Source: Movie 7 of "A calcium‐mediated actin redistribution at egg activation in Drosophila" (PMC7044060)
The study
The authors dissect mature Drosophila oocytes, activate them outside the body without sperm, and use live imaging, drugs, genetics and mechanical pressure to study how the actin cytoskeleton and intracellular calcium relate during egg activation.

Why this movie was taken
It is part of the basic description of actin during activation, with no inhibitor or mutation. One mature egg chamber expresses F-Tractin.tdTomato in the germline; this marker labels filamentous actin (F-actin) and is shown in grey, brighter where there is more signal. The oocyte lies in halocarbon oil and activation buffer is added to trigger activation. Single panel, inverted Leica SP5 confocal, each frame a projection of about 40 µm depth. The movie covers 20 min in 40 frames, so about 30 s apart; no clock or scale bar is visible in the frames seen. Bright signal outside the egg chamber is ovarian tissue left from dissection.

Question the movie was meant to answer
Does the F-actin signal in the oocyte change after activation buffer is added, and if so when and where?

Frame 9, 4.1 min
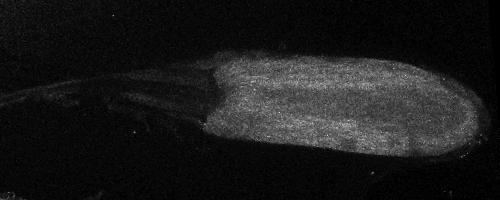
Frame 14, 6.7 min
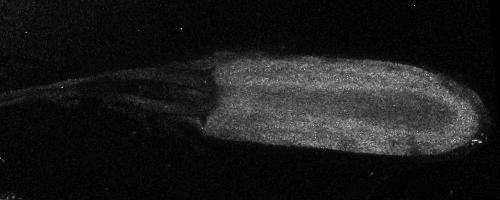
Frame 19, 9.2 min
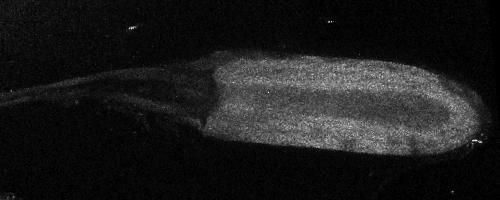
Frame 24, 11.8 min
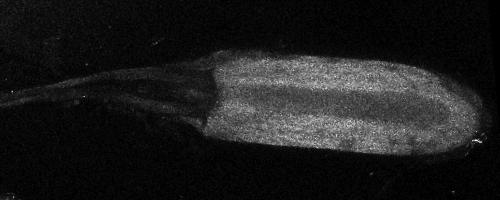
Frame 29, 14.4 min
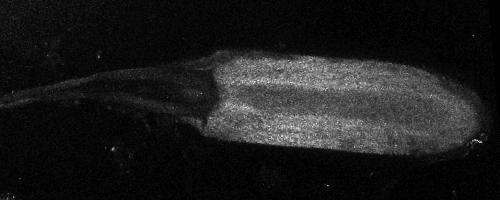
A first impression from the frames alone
Rise and fall of F-actin keep the same spacing across the cell, like one pulse with a local timer. Seen: the F-Tractin band brightens at the posterior tip from about 4 min, at mid-body around 9 min and in the anterior half by 12-14 min. The fall follows in the same direction, and at 14.4 min the anterior is still gaining while the posterior loses. My earlier notes give about seven minutes for each half-way point to cross the cell, so the time spent enriched is similar everywhere and the pulse is nearly as long as the egg. Inference: one trigger passes each place and starts a fixed local programme of gain then loss. A rise wave and an unrelated later loss wave would not have to keep step. A mature fly egg is roughly half a millimetre long (general knowledge; no scale bar here), so the front moves at about one micron per second, slow enough for a calcium-type wave. Calcium is not imaged. The background does not mention a constant dwell time.

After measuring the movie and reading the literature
Actin pulse lasts about seven minutes along one egg
In one activating fly egg the actin signal rises and then falls in two fronts that cross at the same speed, so each place stays bright for about seven minutes, but two other eggs with the same fronts did not keep this spacing constant, so a fixed local timer is not shown.

When a mature fly egg is activated, its F-actin signal brightens from the posterior forward and later fades. The reader proposed that rise and fall keep a constant spacing, as if each patch of cortex ran a fixed programme once triggered.

Two needed tests cannot be run: calcium was not imaged in this egg, and no movie carries an inert red fluorophore. The test that could be run, repetition, went against a general rule: constant spacing holds in 1 of 3 eggs with both fronts.

In Movie 7 it does hold. Half-rise and half-fall fronts both take about 0.031 min per pixel, and each place stays bright for 6.9 min (SD 0.4) with no slope. A two-sigmoid fit agrees but is less precise. Constancy is approximate: mid-egg lasts about a minute longer than the poles, and measuring the fall against the starting level makes the anterior over a minute longer. Speed is about 0.7 µm/s.

In Movie 6, which also shows calcium, actin dwell shortens towards the anterior, as calcium dwell does. Actin fall trails calcium fall by 1.3 min (SD 0.4; r between dwells 0.79), and three strips give the same answer. Movie 9 (Lifeact) has both fronts with dwell from 4.9 to 7.9 min. In water (Movie 10) actin rises nearly everywhere together and stays partly high. The simplest inference for activation buffer is a delayed copy of a travelling calcium pulse, though parallel fronts correlate under any mechanism.

Movie 8 (Robb's buffer) disagrees. Actin is half gone by about 5 min at the posterior and 14 min mid-egg; calcium peaks at 18-20 min and is half gone at about 25. Removing a brightness step at frames 24-25 leaves the order unchanged. Posterior actin drops from 148 to 87 while calcium rises from 98 to 115, so a focus change common to both channels is unlikely; tdTomato bleaching may contribute. This is 1 of 3 two-channel eggs. Figure S3's egg agrees by eye only in part. So calcium fall is not always needed for actin loss, but a timer is not shown.

The paper reports the wave, its recovery and its lag behind calcium, with 4, 10 and 16 min for this egg, and no actin wave without a calcium wave. I found no local duration or fall speed there. The nearest outside result, actin reset in mammalian cells, is calcium-triggered and transient with duration following calcium. What is left is a modest measurement in one egg, and one suggestive uncoupled egg.

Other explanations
1) Fixed local programme started by calcium rise (the reader's), about 25%. For: equal speeds in Movie 7; mean dwell 6.4-7.1 min in Movies 6, 7, 9 and 10 although calcium dwell was 7.9 and about 9 min. Against: dwell changes along the egg in Movie 9 (4.9 posterior, 7.9 mid, 6.5 anterior; slope 0.0037±0.0011) and Movie 6 (-0.0046±0.0013; all three strips negative); in water actin settles near 100-110, above its 77-80 pre-rise level; the delay from calcium rise to actin rise is not constant in Movie 6 (2.68 min, SD 0.83). In Movie 8 dwell is 5.8-8.9 min (raw and step-corrected), on rises of only 4-21 grey levels, with no rise measurable at the two posterior positions: not a clean test.
2) Mixed control: calcium rise starts the pulse; calcium fall can end it but is not required. About 15%. Fits Movies 6 and 8 together; untested.
3) Two unrelated waves of equal speed by chance, about 5%.
4) Swelling, focus, bleaching or marker effect as main cause, about 5%. Against: sarah and 2-APB eggs swell without a wave; in Movie 8 GCaMP rises while tdTomato falls. For: no inert control; Movie 8 has a tdTomato step of up to 20 grey levels at frames 24-25 and 2.5% saturation early; its marker is never shown unactivated with the same exposure, so bleaching could add to the later decline. Lifeact (Movie 9) shows the fronts too, but also binds actin.
GCaMP bleed-through is excluded for Movie 7 by its genotype in the legend.

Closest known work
Nearest: PMC7044060 (opened, the source). Same wave, recovery and lag. Left as new: local duration and equal front speed in one egg, and actin loss ahead of calcium loss in Movie 8.
PMC5140269 (opened, passages): calcium-mediated actin reset in mammalian cells; calcium-triggered, self-ending within 5 min, duration correlated with calcium influx. Same kind of event; no egg-wide front.
PMC4400597 (opened, passages): single calcium wave and slower recovery in the fly egg; no actin pulse timing.
PMC8331238 (opened, passages): model in which an F-actin front follows calcium; no local duration.
PMC9206115, PMC4905281 (search results only, not opened): excitable Rho and F-actin waves in frog and starfish.

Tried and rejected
- Bleaching, saturation, repeated frames and drift as the cause in Movie 7.
- Constant dwell as a rule: fails in Movies 6 and 9. Movie 9's posterior rise is only 5-9 grey levels, so its short dwell there is weak.
- Actin always following calcium fall: fails in Movie 8.
- The step in Movie 8 as the explanation: with it removed, half-fall still runs 4.7 (posterior) to 15.8 (mid) to 12.6 min (anterior), calcium 24.7-26.3; a 5% drop precedes the step at every position, and calcium peaks at 18-20 min. One 5% onset (x=315, 3.2 min) is out of sequence because that trace starts high.
- Independent tissue control in Movie 8: first region empty; the other bright patch gains and loses calcium and actin like the egg, so it is not independent. No control obtained.
- Not runnable: inert fluorophore, calcium in Movie 7, more Robb's buffer eggs.
- Movie 8 times use its clock (31 min, not the legend's 25); Movies 6, 9, 10 use legend durations.

